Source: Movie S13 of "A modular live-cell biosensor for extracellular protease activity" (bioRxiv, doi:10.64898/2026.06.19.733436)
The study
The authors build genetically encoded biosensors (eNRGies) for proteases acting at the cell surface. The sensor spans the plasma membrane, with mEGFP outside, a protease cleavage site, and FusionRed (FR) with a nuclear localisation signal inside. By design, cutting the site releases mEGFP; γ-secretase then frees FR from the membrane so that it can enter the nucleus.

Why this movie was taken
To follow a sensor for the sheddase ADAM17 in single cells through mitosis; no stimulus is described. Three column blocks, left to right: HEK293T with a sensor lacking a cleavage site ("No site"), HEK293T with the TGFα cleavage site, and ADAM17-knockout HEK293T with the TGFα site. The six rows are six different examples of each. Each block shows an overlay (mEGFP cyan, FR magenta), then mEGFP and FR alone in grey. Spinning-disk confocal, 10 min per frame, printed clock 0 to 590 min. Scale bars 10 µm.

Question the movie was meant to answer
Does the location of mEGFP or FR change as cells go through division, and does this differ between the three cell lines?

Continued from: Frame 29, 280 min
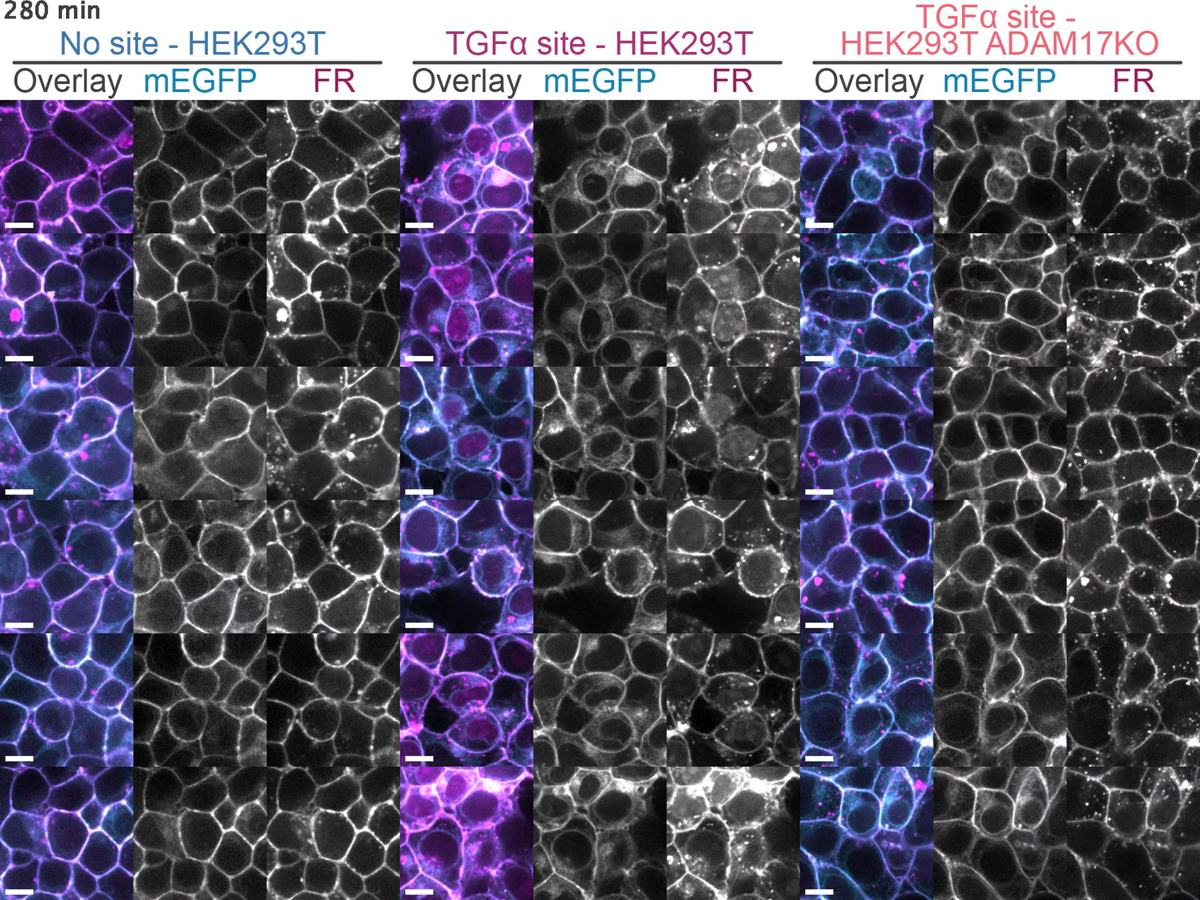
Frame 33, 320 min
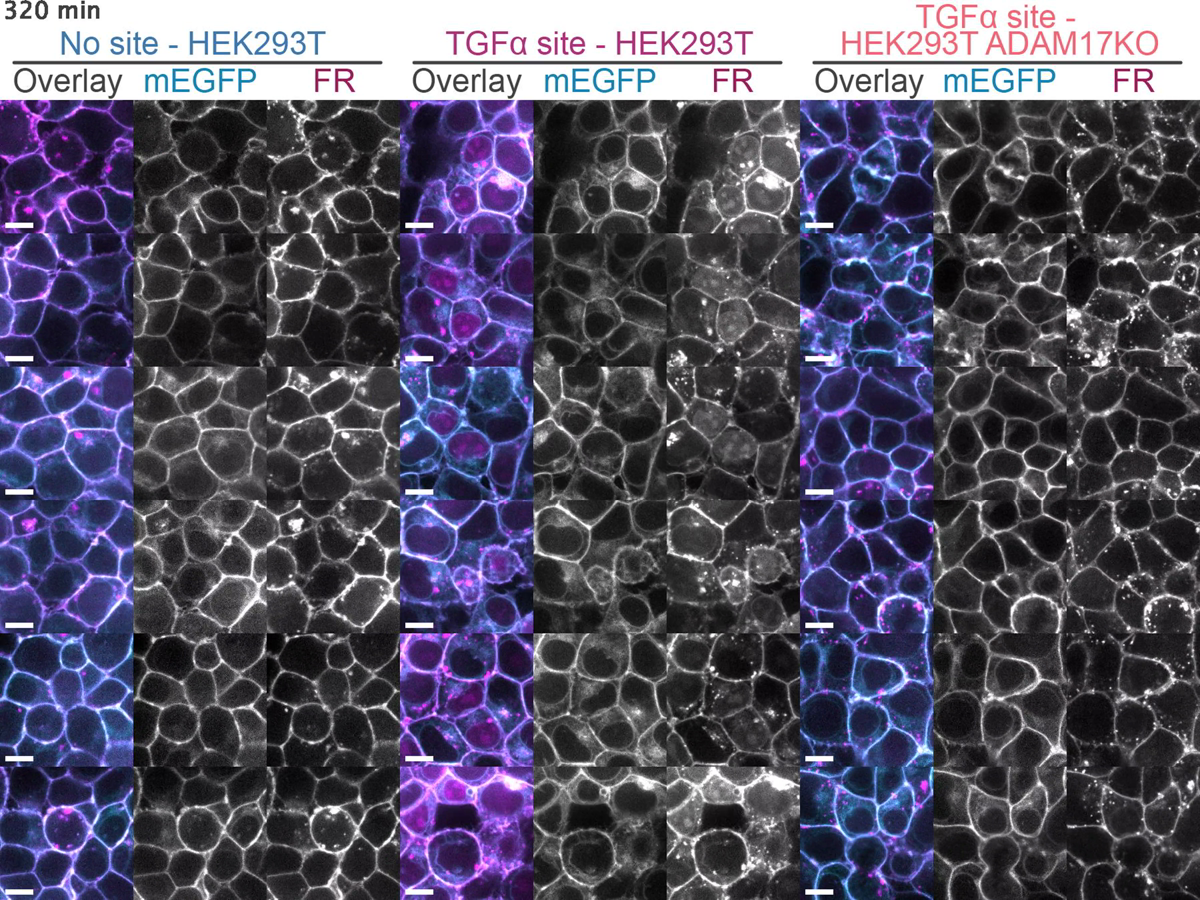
Wild-type TGFα-site cells pass from cytokinesis into early G1, again collecting FR in their new nuclei. In the fourth example, the mother is still round at 290 min, ruffled and longer by 300 min, and two small daughters by 310 min, so cleavage takes about 10–20 min. The rough surface probably reflects cortical contraction and blebbing. By 320 min FR fills the interior of one daughter, while mEGFP mainly marks its membranes.

In the third example, nuclear FR in both daughters climbs to about 1.5 times the mother's level by 300–310 min, with brighter patches that could be nucleoli. The fifth example's daughters flatten and regain membrane clusters beside their nuclei, suggesting Golgi reassembly.

New entries follow. A central wild-type cell in the sixth example loses its nucleus by 310 min and is a sphere at 320 min, and a nucleus in the fifth is breaking down by 320 min. In the sixth knockout example, a second cell opens its nucleus by 290 min, is spherical by 300 min and is furrowed at 320 min, its interior dark throughout. A rounded sixth no-site cell keeps both labels at its rim, and the first knockout daughters share a brightening border, again with little nuclear FR.

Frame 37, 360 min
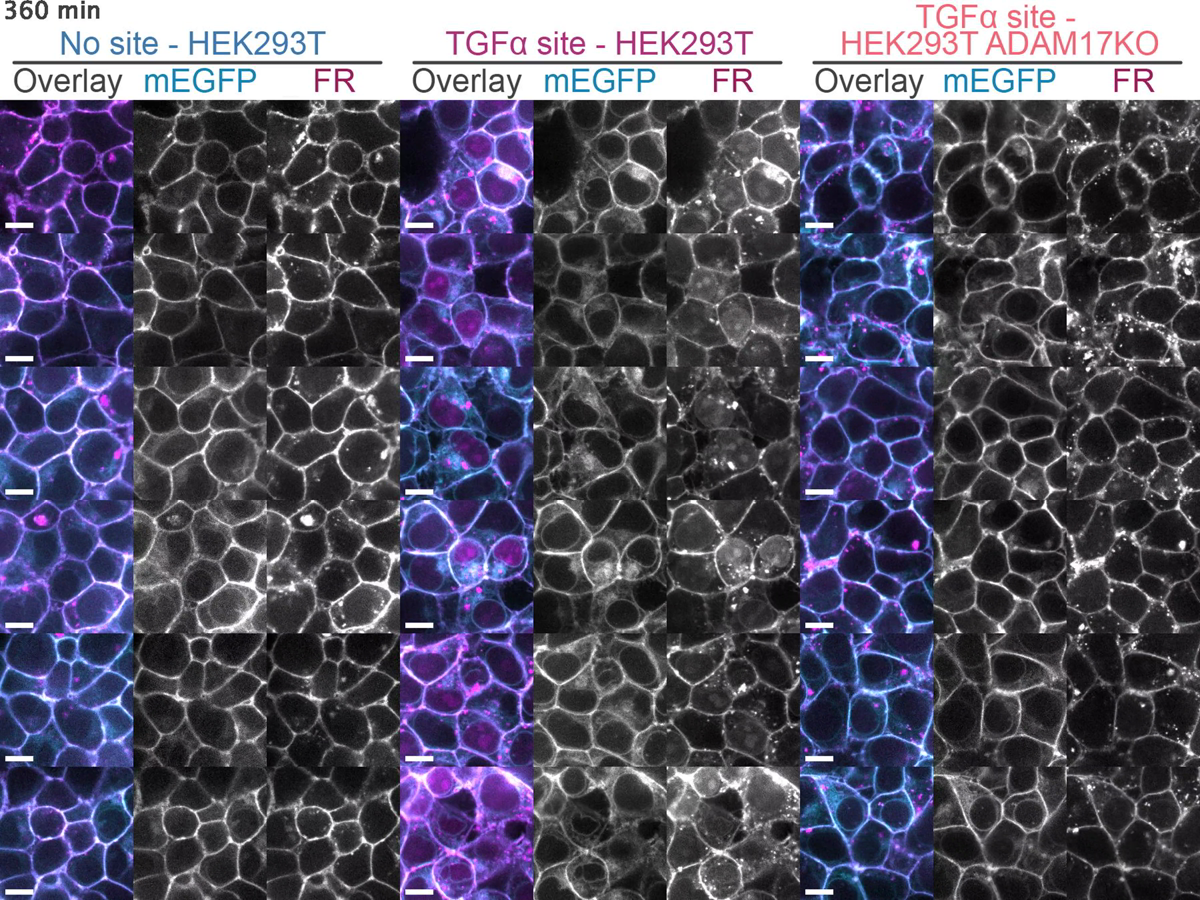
The fourth wild-type TGFα-site pair completes nuclear reassembly, and soluble FR accumulates in both daughters, though not in step. One has an FR-filled nucleus inside an mEGFP-bearing rim at 330 min. Its sister stays hazy and speckled through 350 min, then shows an equally clear FR-containing nucleus at 360 min; a focal-plane difference may exaggerate the delay.

Two more wild-type cells divide. In the sixth example the sphere lengthens at 340 min and is two daughters by 350 min, and by 360 min FR in them is roughly twice the mother's nuclear level. In the fifth, a cell is spherical at 330–340 min and gives smaller cells by 350 min. A crumpled membrane inside one at 360 min is probably its re-forming nuclear envelope. FR returns there to only about the mother's faint level, so cells differ in how much they gain.

The sixth no-site example provides the control: its rounded cell is two-lobed at 340 min and two small daughters by 350 min, with both labels at their surfaces and dark interiors.

The third example's daughters still hold nuclear FR at 360 min, but it has already fallen to roughly half its peak, so retention is not complete.

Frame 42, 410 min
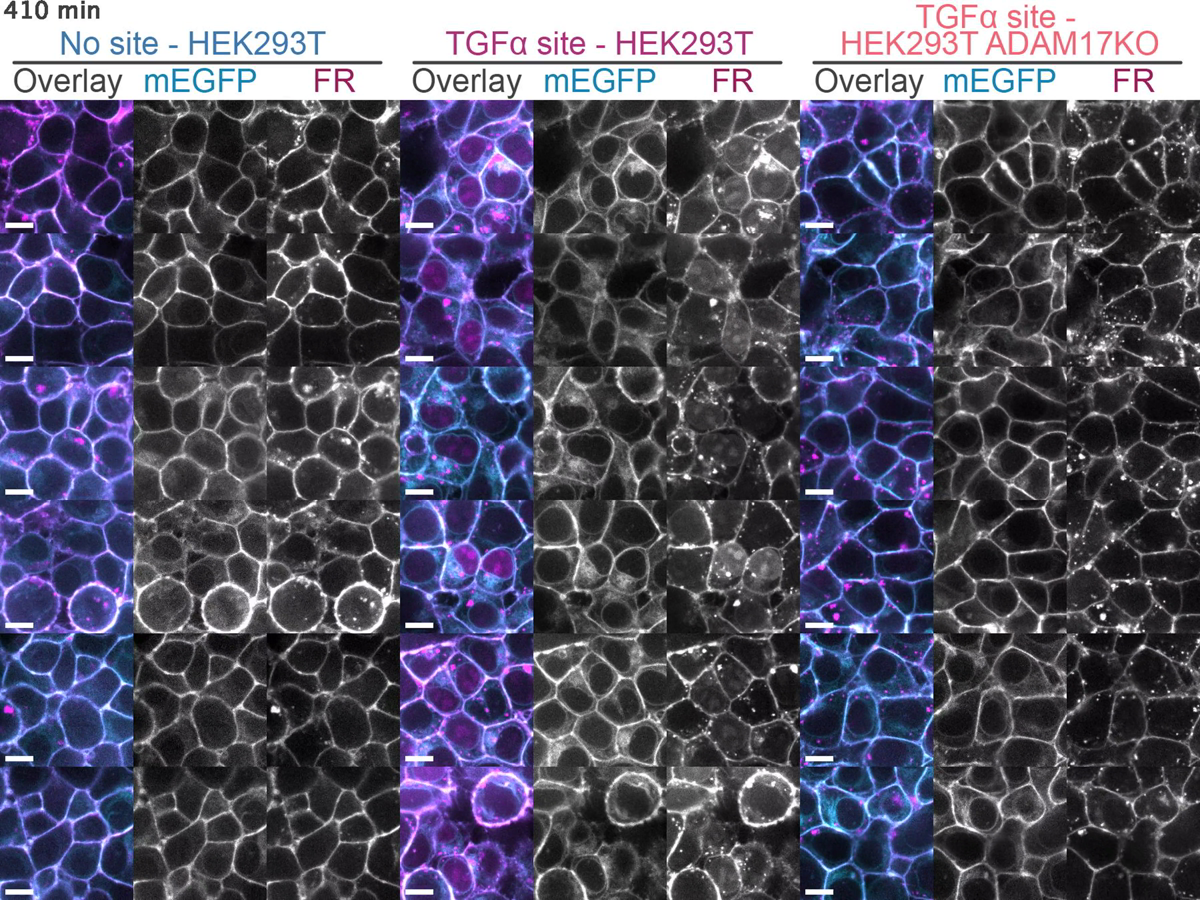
The fourth wild-type TGFα-site daughters settle into early G1, and FR in both nuclei reaches its highest level around 370–390 min, roughly 1.6 times that of the mother's nucleus. Bright spots inside are probably nucleoli, and mEGFP-rich membrane collects beside both nuclei near their shared border, consistent with a reassembling Golgi. In the fifth example, the crumpled envelope smooths into a nuclear ring by 370–380 min, completing exit from the division seen at 350 min. The older third-example daughters remain FR-positive, but at about half their early peak or less. Their pool is therefore fading while the borders dim much less, as if it is broken down faster than it is replaced.

New mitoses are starting. In the sixth wild-type example, a cell that still had a distinct nucleus at 390 min turns hazy by 400 min and is a sphere by 410 min, with both labels strong at its rim. Intact sensor evidently stays at the surface as the nucleus opens. Large no-site cells in the fourth example round from about 390 min and likewise keep both labels at their rims.

The sixth no-site and first knockout daughters spread back into the layer, with nuclei still dark.

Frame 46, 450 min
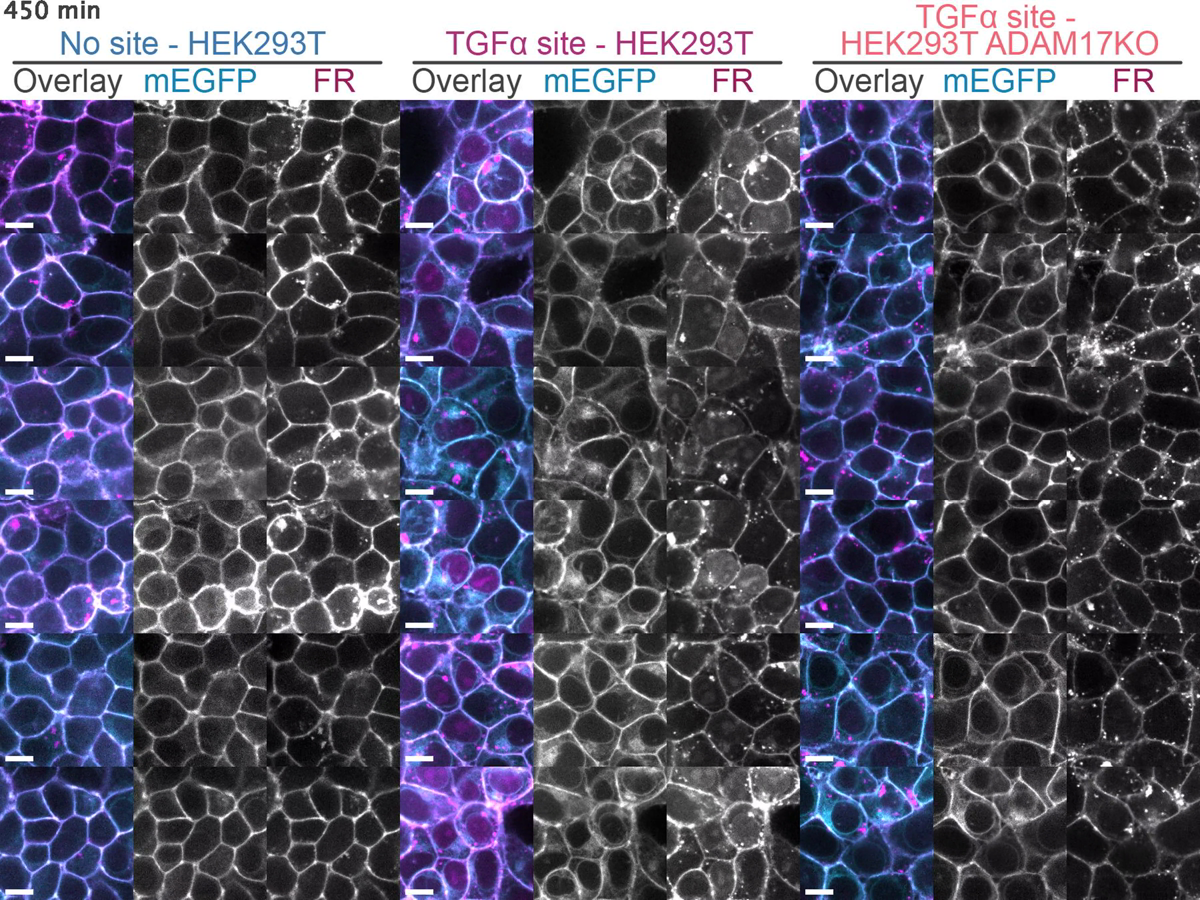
The sixth wild-type TGFα-site cell goes from a mitotic sphere to probable early G1 daughters in about 40 min. Its surface becomes ruffled and irregular at 420 min, and smaller, probable daughter profiles holding folded membranes replace it by 430 min. At 450 min FR fills the interior of one, probably its new nucleus, while mEGFP mainly marks membranes. Re-import of soluble FR carried through mitosis would explain this, although new cleavage could add to it.

The fourth no-site example provides the contrast. Its large round cells give way to small, bright-rimmed cells by 440–450 min, confirming mitosis as the likely reason for rounding. Both labels stay at the surface and the interiors remain largely dark.

New wild-type entries are probable in the first and fourth examples, where cells turn hazy and round with strong rims by 450 min. The older fourth-example daughters still have clearly FR-positive nuclei about 140 min after division, but the level is well below its peak at about 390 min. The pool supplied around division is therefore being diluted or degraded, with any basal cleavage too slow to hold it up.

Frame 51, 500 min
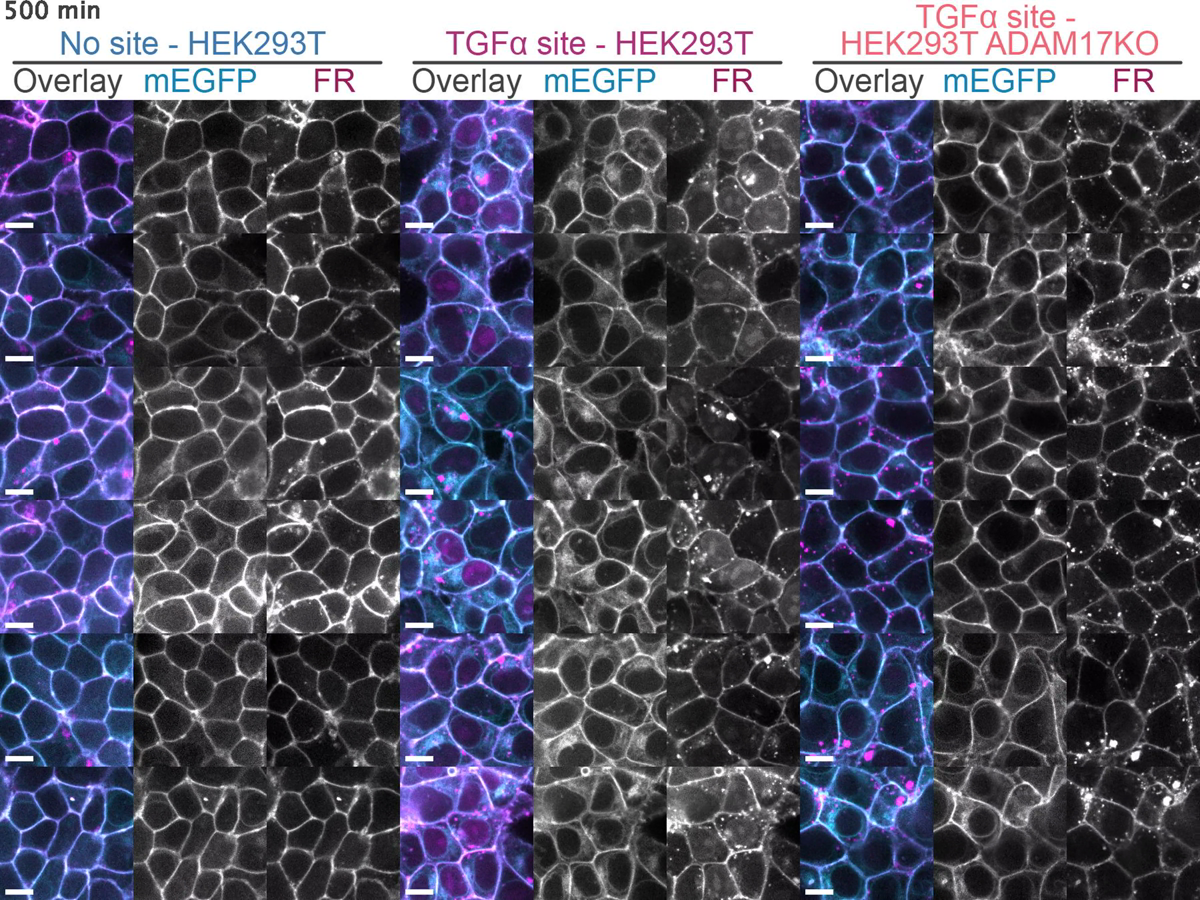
Wild-type TGFα-site cells that entered mitosis earlier now pass through it. In the first example, the hazy cell becomes a sphere with both labels strong at its rim by 460–470 min, then shrinks and loses that bright rim by 480 min. Smaller profiles with diffuse FR inside replace it by 490–500 min. It probably divided, though I see no clear furrow. Its large FR-rich clump persists throughout and is probably a lysosome or endosome, not cleaved nuclear FR. The round fourth-example cell also gives way to smaller, flatter profiles, less clearly traceable.

Control cells stay without nuclear FR. In the third no-site example, a small round profile appears over a large angular cell at 460 min, widens by 470 min and has flattened into the layer by 480–500 min, with a border bright in both labels. It is probably a rounded cell settling from above, perhaps after dividing, but no division is visible in this plane. The fourth no-site daughters spread into angular cells, and the first knockout pair keeps a strong shared border; their nuclei stay dark.

Older wild-type daughters in the fourth example still show nuclear FR nearly 190 min after division, at a little over half its peak, so it outlasts division but slowly drains.

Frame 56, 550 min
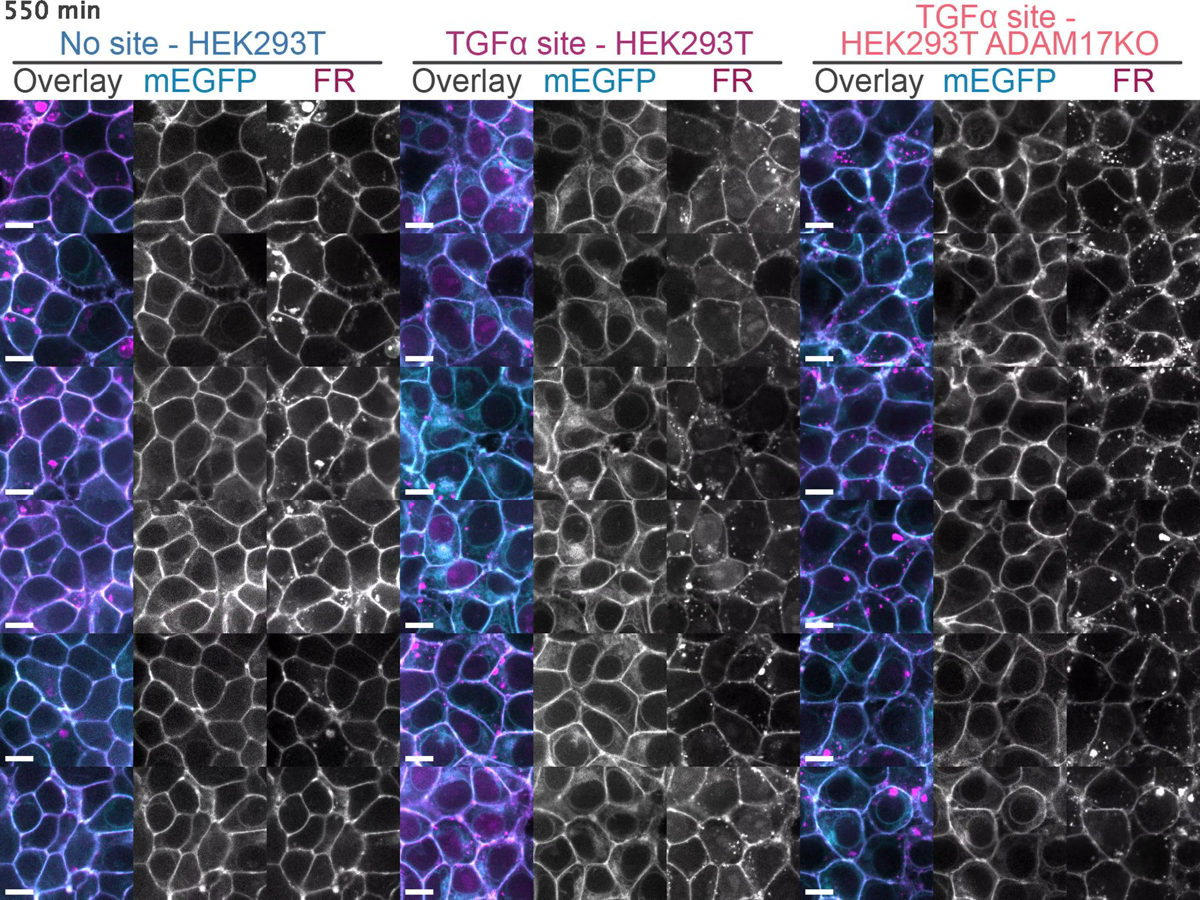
Most cells are in interphase, so this interval mainly tests how lasting the earlier FR redistribution is. One late division is probable in the fourth knockout example: a large cell is rounded at 520–540 min, and by 550–560 min a small round cell and ruffled borders occupy its place. Both labels stay at its borders and the new interiors are dark.

In the fourth wild-type TGFα-site example, both daughters keep FR visible in their nuclei about 240 min after division, while mEGFP-rich membrane gathers into a compact patch in the indentation of one nucleus, consistent with a reassembled Golgi. The FR is clearly lower than in early G1. In the third and fifth examples it is now faint. Surface FR has dimmed too, but by less, so bleaching alone is unlikely to explain the loss; turnover, or dilution as nuclei grow, probably does.

In the first wild-type example, small nuclei contain diffuse FR although the large FR-rich clump has shrunk from view, as expected if the clump was a mobile endosome or lysosome separate from the nuclear pool.

The first knockout pair keeps its bright shared border and dark nuclei. The third and fourth no-site layers settle into angular cells, with both labels at their borders.

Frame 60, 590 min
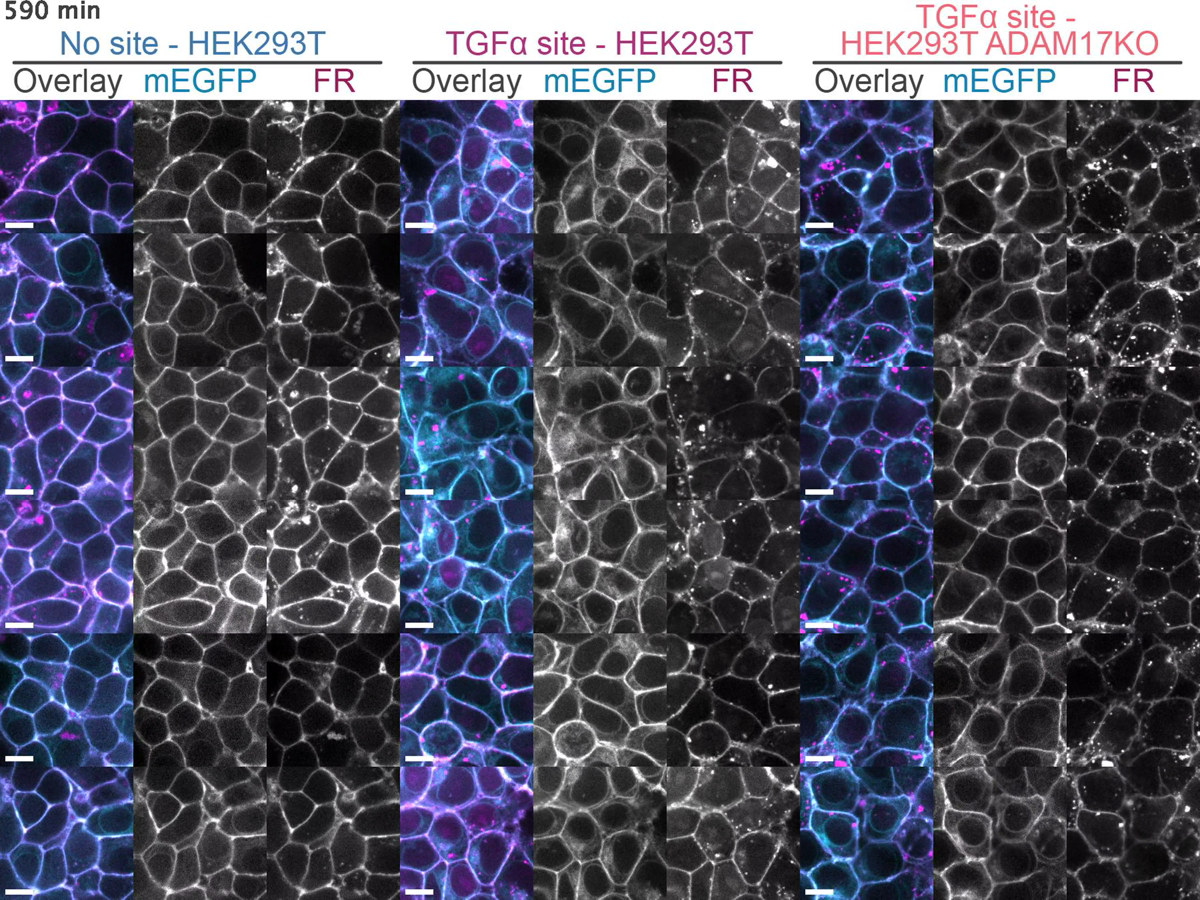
Two cells enter mitosis late, one with ADAM17 and one without, and in both the intact sensor stays at the surface. In the fifth wild-type TGFα-site example, a cell whose contents are already hazy at 550 min becomes granular by 560 min, as if its nuclear envelope had opened. It is round by 570 min with both labels at its rim. By 590 min mEGFP-bearing membrane, probably ER, surrounds a darker centre where the chromosomes and spindle may lie. In the third knockout example, another cell is spherical and speckled inside by 590 min. Neither has divided when the movie ends.

The fourth wild-type daughters still hold some FR in their nuclei about 280 min after division, below their early peak, while most control nuclei remain dark. Across the movie, nuclear FR rises after most wild-type divisions to about 1.3–2 times the mother's level and then declines over hours. No-site and knockout cells divide repeatedly without this rise, so it depends on both the site and ADAM17. The rise fits extra cleavage around mitosis, but concentration of an existing pool into smaller nuclei accounts for part of it.

